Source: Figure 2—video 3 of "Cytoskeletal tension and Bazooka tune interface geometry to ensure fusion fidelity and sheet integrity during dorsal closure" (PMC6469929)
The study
During dorsal closure, the right and left flanks of the embryonic epidermis, separated by the amnioserosa, meet and fuse at the dorsal midline. Fusion starts at the two ends of the opening (the canthi) and proceeds inwards. The authors film living embryos and use genetic perturbations to ask how the flanks are matched and how a continuous sheet is made.

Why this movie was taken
It is part of the description of unperturbed embryos, alongside movies of other junction and cytoskeletal markers. The embryo is y w sqhAX3; sqh GFP: the single grey channel shows GFP-tagged myosin regulatory light chain, so brighter means more myosin. One panel, confocal projection, dorsal view, anterior to the left by the paper's convention. The printed clock runs from 0.0 to 43.2 min, about 0.4 min per distinct frame if evenly spaced. Scale bar 20 µm. Yellow arrowheads were added by the authors to point out fusing cell interfaces.

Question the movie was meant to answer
How is myosin distributed at the edges of the two epidermal flanks, and does this change before, during and after they meet?

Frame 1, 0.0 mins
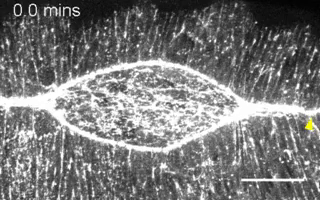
Two epidermal flanks are closing over the amnioserosa, and this embryo is already late in the process: the remaining eye-shaped opening is about 60 µm long and under 30 µm wide, with seams extending from both canthi. Because sqhAX3 removes the endogenous regulatory light chain, Sqh-GFP supplies the working pool and reports non-muscle myosin II wherever it assembles.

Myosin is concentrated in a nearly continuous cable along each leading edge. The smooth, bowed margins fit a cable under tension, though tension is not measured here. The exposed amnioserosa cells carry a patchy apical myosin meshwork; in other work, such networks pulse and shrink these cells, pulling the flanks inward. Behind the edge, the epidermal cells are stretched dorsoventrally, with thinner myosin lines probably following their long borders. As the canthi advance, opposing cells are known to engage through filopodia and lamellipodia, then build new adherens junctions.

The movie asks what becomes of the cable when its two halves meet. Myosin is still strong along the seams just beyond both canthi, so contact does not immediately remove it. The arrowhead marks a fusing interface on the posterior seam, where loss or rearrangement could be followed. Saturation at the edge hides finer differences in myosin level.

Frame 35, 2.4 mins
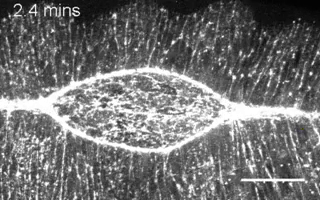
The opening is closing mainly by zipping at its posterior canthus. It shortens from about 60 to 55 µm, nearly all from that end, while its width falls by only about 2 µm. Part of the canthus's advance is the posterior epidermis itself shifting forward by 1–2 µm, so new seam accounts for perhaps 3 µm. The whole dorsal surface also drifts sideways slightly, so the unequal movement of the two flanks is not evidence that one pulls harder.

Both leading-edge cables stay continuous as they converge, and the newly joined stretch remains rich in myosin, with hints of two strands. Myosin therefore outlasts first contact here too; remaining contractile, it could help draw the canthus inward. The arrowed interface shows no clear loss yet.

The amnioserosa meshwork rearranges within tens of seconds, so its myosin is turning over or moving. That fits pulsatile apical contraction, although cell outlines are too unclear to follow individual pulses.

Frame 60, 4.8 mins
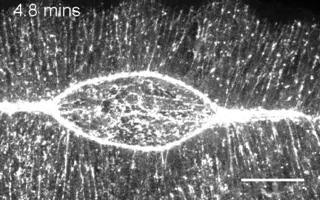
Zipping still dominates, and most of the posterior canthus's advance is now new seam. The opening shortens from about 55 to 50 µm, with the posterior end moving inward by roughly 4 µm and the anterior end by only about 1 µm. Myosin lines in the epidermis just behind the posterior canthus shift forward by at most about 1 µm, so the canthus is leaving them behind as fresh stretches of the two flanks come together.

Both flanks also converge, narrowing the opening by about 2.5 µm. The cables remain unbroken and smoothly curved, consistent with sustained contraction while the amnioserosa shrinks.

The newly closed seam keeps dense myosin, and the two strands hinted at earlier are harder to separate. The cables may be drawing closer, but saturation prevents distinguishing merger from blur, and there is no sign of disassembly.

In the amnioserosa, rings and filaments of myosin form and dissolve within a minute, further evidence of continuing cortical remodelling.

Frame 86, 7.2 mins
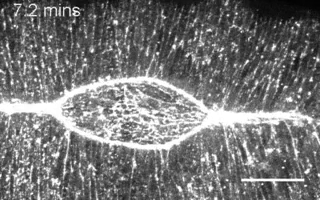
Closure continues through both zipping and flank convergence, with zipping slower than before. The opening shortens from about 51 to 47 µm and narrows from about 24 to 21.5 µm. The posterior canthus still moves most, by about 2.5 µm, largely by around 6 min. Nearby epidermal myosin lines move forward by roughly 1 µm with it, so only part of that advance is new seam. Advance may therefore be intermittent, perhaps as opposing cells engage in turn.

The leading-edge cables remain unbroken. Along the older posterior seam, two myosin strands are now easier to distinguish, which weakens my earlier suggestion that they might be merging. They may be the former cables lying side by side. At the oldest visible end of this seam the strip of dense myosin also narrows by about a quarter, while the younger seam stays full and neighbouring epidermal borders do not dim, so myosin may be starting to decline where contact is oldest.

In the amnioserosa, the ring seen at 4.8 min has vanished, while an elongated myosin-poor patch near one flank persists and becomes clearer. It is probably cortex in a relaxed phase, but without cell outlines that remains a guess.

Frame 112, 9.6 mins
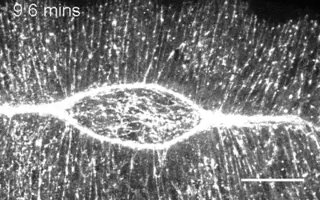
Closure now draws on both canthi about equally, along with flank convergence. The opening shortens from about 47 to 43 µm and narrows from about 22 to 19.5 µm. Each canthus advances roughly 2 µm, mostly after about 8.4 min. The anterior epidermis hardly shifts, so its canthus is probably gaining new seam. At the posterior end, nearby epidermal lines move forward by 1 µm or more, leaving less of that advance to zipping. The earlier posterior bias was therefore not fixed.

Both cables stay continuous. The two strands in the older posterior seam remain resolvable, making a passing focus change less likely and supporting persistence of the paired cables after contact.

In the amnioserosa, the myosin-poor patch I called persistent partly fills by about 8 min, then clears again. Another opens near the anterior canthus around 8–8.4 min and refills. This waxing and waning over 1–2 min fits pulsed actomyosin assembly, though the accompanying cell contractions cannot be resolved.

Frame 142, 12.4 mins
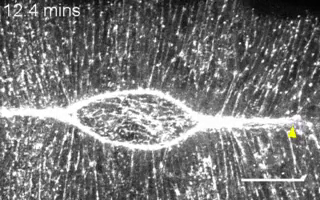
Zipping now works from both canthi, with somewhat less flank convergence. The opening shortens from about 44 to 39 µm but narrows by only about 1.3 µm. The anterior canthus advances roughly 2.5 µm and the posterior about 2 µm. Epidermal myosin lines beside the posterior canthus barely move, so its advance is mostly new seam, whereas anterior tissue shifts somewhat with its canthus.

One leading-edge cable loses a slight corner where myosin lines ran back into the epidermis. Those lines fade as the edge rounds out, perhaps because a local pull relaxed.

Near the arrowhead, on the oldest visible posterior seam, one of the two strands becomes dimmer and patchier, extending the narrowing of dense myosin that began there between about 5 and 7 min. The neighbouring epidermal borders do not dim with it, which favours local myosin loss after fusion over a general change of focus.

In the amnioserosa, a myosin-poor zone beside one flank widens through about 11.6 min and then fills with filaments, while another beside the opposite flank expands, so neighbouring regions are out of step.

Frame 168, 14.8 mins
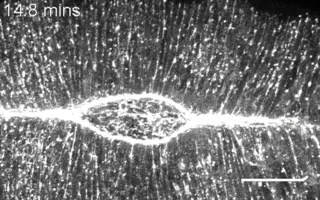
Zipping from both canthi and flank convergence continue together, and convergence picks up again. The opening shortens from about 39 to 34 µm and narrows from about 17.5 to 15 µm. Each canthus advances roughly 2–2.5 µm while the epidermal myosin lines beside it barely shift, so most of the shortening at both ends is new seam. The cables stay continuous around the shrinking opening, as expected if they keep contracting as they shorten.

Myosin is now more clearly lower in the oldest visible posterior seam: near the formerly arrowed interface, the dense band breaks into faint, patchy strands, while the younger seam near the canthus stays bright. This gradient strengthens the case for myosin loss after fusion. The older anterior seam also resolves abruptly into thin strands at 14.8 min, but both flanks are dim at that moment too, in a brightness cycle of the whole field lasting about 1.7 min, so that abrupt step is probably imaging; only a slow anterior decline lies beneath it.

In the amnioserosa, a small myosin ring assembles beside one flank around 14 min and persists, while the myosin-poor zone opposite only partly refills, so the remodelling remains local.

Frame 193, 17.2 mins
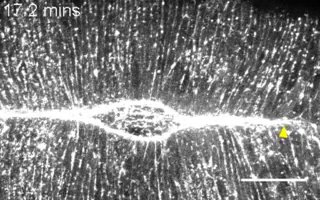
Closure quickens, with both canthi zipping and the flanks converging. The opening shortens from about 34 to 28 µm and narrows from about 15 to 12 µm, spread over the whole interval. The anterior canthus now moves more, by about 4 µm against 2–3 µm posteriorly, while the epidermal myosin lines beside each shift much less, so both ends are mainly gaining new seam. As the angle between flanks sharpens, more opposing cells probably come within reach of one another at once.

The cables remain unbroken. Both older seams look denser at 16.8–17.2 min, where the separate strands seem to fill in almost to the interface arrowed again on the posterior seam. Both epidermal flanks brighten at the same moment, so this is probably a brief brightening of the whole field and not myosin returning. The oldest few micrometres of posterior seam still carry less than half the width of dense myosin they had at the start, so loss there is holding.

In the amnioserosa, the small ring dissolves within a minute. A myosin-poor zone opens near the anterior canthus, then largely fills by 17.2 min, while another beside one flank persists, so remodelling stays local as the tissue shrinks.

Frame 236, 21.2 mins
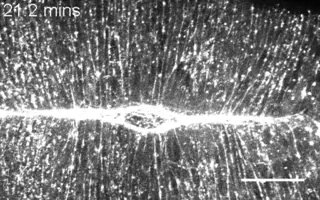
The anterior canthus now leads closure. The opening shortens from about 28 to roughly 14 µm and narrows from about 12 to 9 µm. The anterior end of the clearly exposed amnioserosa retreats by up to 10 µm, against about 5 µm posteriorly, while the epidermal myosin lines beside the anterior canthus hardly shift. Zipping therefore probably explains most of the shortening. However, faint gaps within the bright myosin just behind the anterior end suggest the flanks there are very close but not fully sealed, so its advance may be overestimated. The canthi nearly stall between about 18.4 and 19.6 min, yet the exposed area still falls by about 30% as the flanks converge, so only zipping pauses. It then quickens, as expected if long stretches of opposing edge engage together once nearly parallel.

The cables still ring the opening, and the younger seams beside both canthi remain dense with myosin. The oldest visible parts are plainly weaker: past the formerly arrowed posterior interface the band has become thin and branched, and the far anterior seam is patchy. Nearby borders stay sharp, so myosin is being lost from the seam's older ends while the opening is still closing.

In the shrinking amnioserosa, the myosin-poor zone beside one flank breaks up by about 19 min, leaving a compact, still-changing meshwork.

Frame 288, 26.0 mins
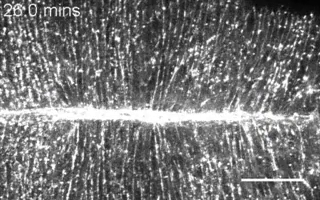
The last exposed amnioserosa is covered, and the two flanks now form one midline seam. The final step is mainly lateral convergence: by about 22.8 min the gap is still roughly 12 µm long but only a few micrometres wide. It becomes a slit at 23.6 min and is almost gone by 24.4 min. With the edges nearly parallel, cells along the whole remaining stretch probably engage almost together. A few dark flecks at 26.0 min could mark incomplete sealing; the amnioserosa's fate below cannot be seen.

Myosin stays dense where the flanks have just met, so closing the ring does not immediately dismantle the cable. Both older ends, arrowed at 23.6 min, thin further into separate, patchy strands that persist to 26.0 min. Similar thinning at two ends, with nearby epidermal lines still sharp, favours myosin loss or redistribution with seam age.

As the opening disappears, the tissue beside it also begins to spread along the midline. Posterior epidermal lines slide up to 2–3 µm posteriorly, anterior ones start to move about 0.5 µm the other way, and central ones barely move, perhaps because tension along the seam eases.

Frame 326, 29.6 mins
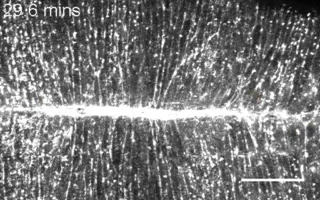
With the opening shut, the posterior end of the seam is changing from a straight myosin cable into individual, angled cell contacts. At 26.0 min, two thin strands ran almost parallel at its far end. By 27.6–28.4 min the two interfaces arrowed there meet at a vertex, and by 29.6 min they form a clear V joined to a myosin-rich dorsoventral border. In E-cadherin embryos of this study a similarly straight seam becomes zigzag as opposing cells interlock, so the V is probably an interlocking contact. The kink also suggests that tension along the seam no longer outweighs pulling by neighbouring borders; cable relaxation or a stronger lateral pull would both fit.

The intermediate posterior seam also breaks into patches, while the younger middle stays dense. Because nearby borders remain crisp, this further supports myosin loss or redistribution with age. The anterior limit of the dense band, also arrowed at 28.4 min, shows no comparable retreat, so the change is uneven.

The posterior border slides another 1–1.5 µm posteriorly, and borders beside the anterior seam now slide by a similar amount the opposite way, while central ones barely move. The seam is therefore stretching towards both ends, consistent with continued release. Small dark flecks shift within the bright seam, but saturation prevents judging whether sealing is complete.

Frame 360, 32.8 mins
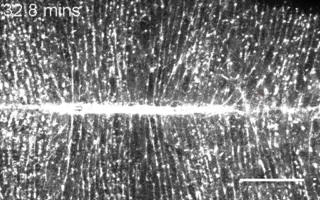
The sealed seam keeps remodelling from its posterior end, where cable-like myosin gives way to ordinary cell contacts. The dense band's posterior tip draws back by about 5 µm, mostly around 31 min, and the bright patches that lay beyond it at 29.6 min shrink to a thin, beaded line. The middle stays saturated but slightly slimmer and straighter. Nearby borders remain distinct while sliding the other way, which favours local loss or redistribution over a change of focus or transport with the tissue.

The dense band now ends near a myosin-rich border that emerges in one flank from about 30 min and lengthens and branches by 32 min. It nearly lines up across the seam with a border already bright in the opposite flank, forming an almost continuous dorsoventral line. A second bright border does the same across the anterior seam, its two halves meeting within about 1 µm. These probably reflect matched cells or compartments, but no identity marker confirms it.

The V-shaped junction persists and slides about 2 µm posteriorly, anterior borders slide up to about 1 µm anteriorly, and central ones shift only about 0.5 µm. The tissue between is therefore spreading along the seam, consistent with easing cable tension. Small dark flecks persist in the anterior seam; they could be gaps or space between strands.

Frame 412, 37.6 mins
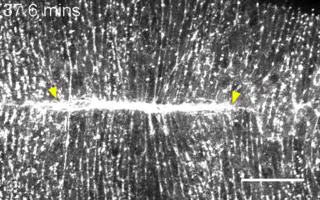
The sealed seam is losing its cable from both ends, while the middle remains myosin-rich. At the arrowed posterior interface, the dense band's tapering tip dims and is gone by about 36 min, taking its visible end back about 4 µm, mostly between 33.6 and 35.2 min, although nearby epidermal borders slide 1–2 µm posteriorly. The band is therefore being dismantled or redistributed, not merely carried along. A thin, curved strand is left beyond it, joining a still-bright dorsoventral border. Further back, myosin gathers at a branched vertex, resembling ordinary cell contacts more than a cable.

The anterior seam, whose dense limit earlier held its place, now frays into separate strands near its arrowed interface. Nearby dorsoventral borders stay sharp, so focus alone is unlikely to explain this. Loss that begins where contact is oldest suggests that junction maturation lowers local myosin recruitment, but no junction marker tests that.

The posterior border that emerged around 30 min fades near the seam by about 36 min, so its alignment across the midline was transient. The bright border crossing the anterior seam, in contrast, stays aligned to within about 1 µm in the two flanks as it slides about 1 µm anteriorly, which is better, though still unmarked, evidence that a particular boundary is matched there.

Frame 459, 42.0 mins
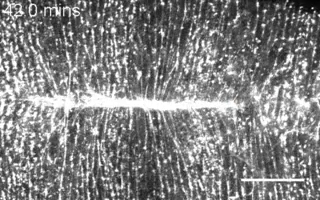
Loss of the cable pauses at the posterior end of the dense seam, where the band's tip holds its place to within about 1 µm, while it continues at the anterior end. Cable dismantling therefore looks stepwise and not in step at the two ends.

Just beyond the posterior tip, myosin remodels quickly. Foci gather where dorsoventral borders reach the midline by 38.8 min, a bright border crosses or closely approaches the midline at 39.6–40.4 min, and a compact cluster appears at 41.2 min but is gone by 42.0 min. The thin curved strand also disappears, and from about 40.8 min a myosin-poor cell surface lies directly beyond the tip, leaving no continuous midline cable there. These cells probably still assemble myosin in short bursts but no longer sustain a cable, although focus may contribute.

The dense anterior band is breaking up over about 15 µm of seam, where it becomes a bundle of separate strands by about 40 min. It looks denser again at 42.0 min, but both flanks brighten then too, so this is mostly a change of the whole field and the loss stands. The middle remains saturated almost 18 minutes after the opening shut, so complete disassembly is much slower than closure of the final gap.

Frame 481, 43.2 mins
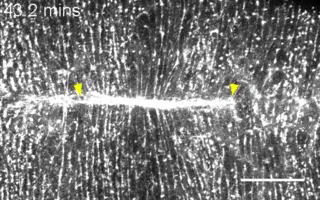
The seam ends the movie with its cable only partly dismantled. Posteriorly, the dense band still stops bluntly at the arrowed interface, with its end moving by less than 1 µm. The myosin-poor cell surface persists just beyond, and a short bright border turns from the tip into one flank. Myosin there now follows individual cell outlines, probably because tension is shared among neighbouring junctions.

Beside the anterior arrowed interface, the broad band resolves into narrow strands around small dark gaps. Part of this step is a dimming of the whole field, but the strands persist from before, so the loss is lasting. The authors' arrowhead now lies well inward of its place at 37.6 min although the tissue has slid the other way, so the front of myosin loss has moved along the seam towards the middle.

The middle, joined last, remains saturated about 19 minutes after the opening shut. Overall, continuous leading-edge cables persist through contact, then myosin declines unevenly from both older ends inward. Fusion therefore does not require immediate cable removal.

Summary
Two epidermal flanks draw together over the amnioserosa, each edged by a myosin cable that presumably shortens like a purse string, while pulsatile-looking myosin remodels in the amnioserosa. Zipping from the canthi and convergence of the flanks close an opening that starts about 60 µm long. Zipping is mainly posterior until about 7 min, then roughly even at both ends; from about 15 min the anterior end leads. The canthi nearly stall from 18.4 to 19.6 min while the flanks keep converging. Between 22.8 and 24.4 min a narrow gap shuts almost along its whole length, probably because many opposing cells engage at once.

The freshly joined edges stay rich in myosin, but the oldest visible posterior seam starts to lose it by about 5–7 min and the far anterior seam soon after. From about 27 min the posterior end kinks into angled cell contacts. The dense band's posterior tip then draws back in steps, around 31 min and again by about 36 min, and from about 37 min roughly 15 µm of anterior seam frays into strands. The middle is still dense at 43.2 min.

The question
Largely answered. Before contact, myosin forms a continuous cable along both leading edges, brighter than the epidermal borders behind them (0.0–23 min). When the flanks meet, the cables come together into a dense seam without visible prior loss. Afterwards, myosin falls with seam age, from both ends inward: at the posterior end from about 5 min, at the anterior end from about 10 min and most clearly after 37 min, while the last-joined middle stays bright for about 19 minutes. The whole field brightens and dims by several per cent about every 1.7 min, which makes strands seem to merge and separate; the decline remains when this is allowed for. Saturation hides level differences within the cable and whether the paired strands merge. Without a junction marker, myosin loss cannot be timed against junction formation.

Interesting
Epidermal borders converge on the central seam most strongly at about 14–20 min; they already slant at the posterior end at 0.0 min. From about 24 min anterior borders slide 5–6 µm anteriorly and posterior ones 6–7 µm posteriorly, so tissue along the seam lengthens by almost a fifth and the fan partly relaxes. The gathering of tissue towards the opening is thus partly undone after closure. The movement is clear, its cause uncertain: seam tension may ease, or pull from outside may rise. Laser cuts along and across the seam, compared by contact age, would separate these.

Posterior myosin loss is stepwise: the band retreats, pauses, then ends bluntly at one interface beside a myosin-poor cell surface (30–43.2 min). Individual contacts may switch from cable to ordinary cortex as their junctions mature. This is tentative; unsaturated two-colour imaging of myosin and E-cadherin, through full depth, could show whether each loss follows local junction maturation.

After closure, three of the strongest myosin borders in each flank reach the seam about 27–31 µm apart, close to the roughly 28 µm repeat of engrailed stripes in another embryo of this study. The anterior one lines up across the midline to within about 1 µm; finer borders match no better than chance. Parasegment boundaries are enriched in myosin in younger embryos (PMC4915814), so these may be segmental boundaries being aligned. An engrailed marker in this strain would test it.

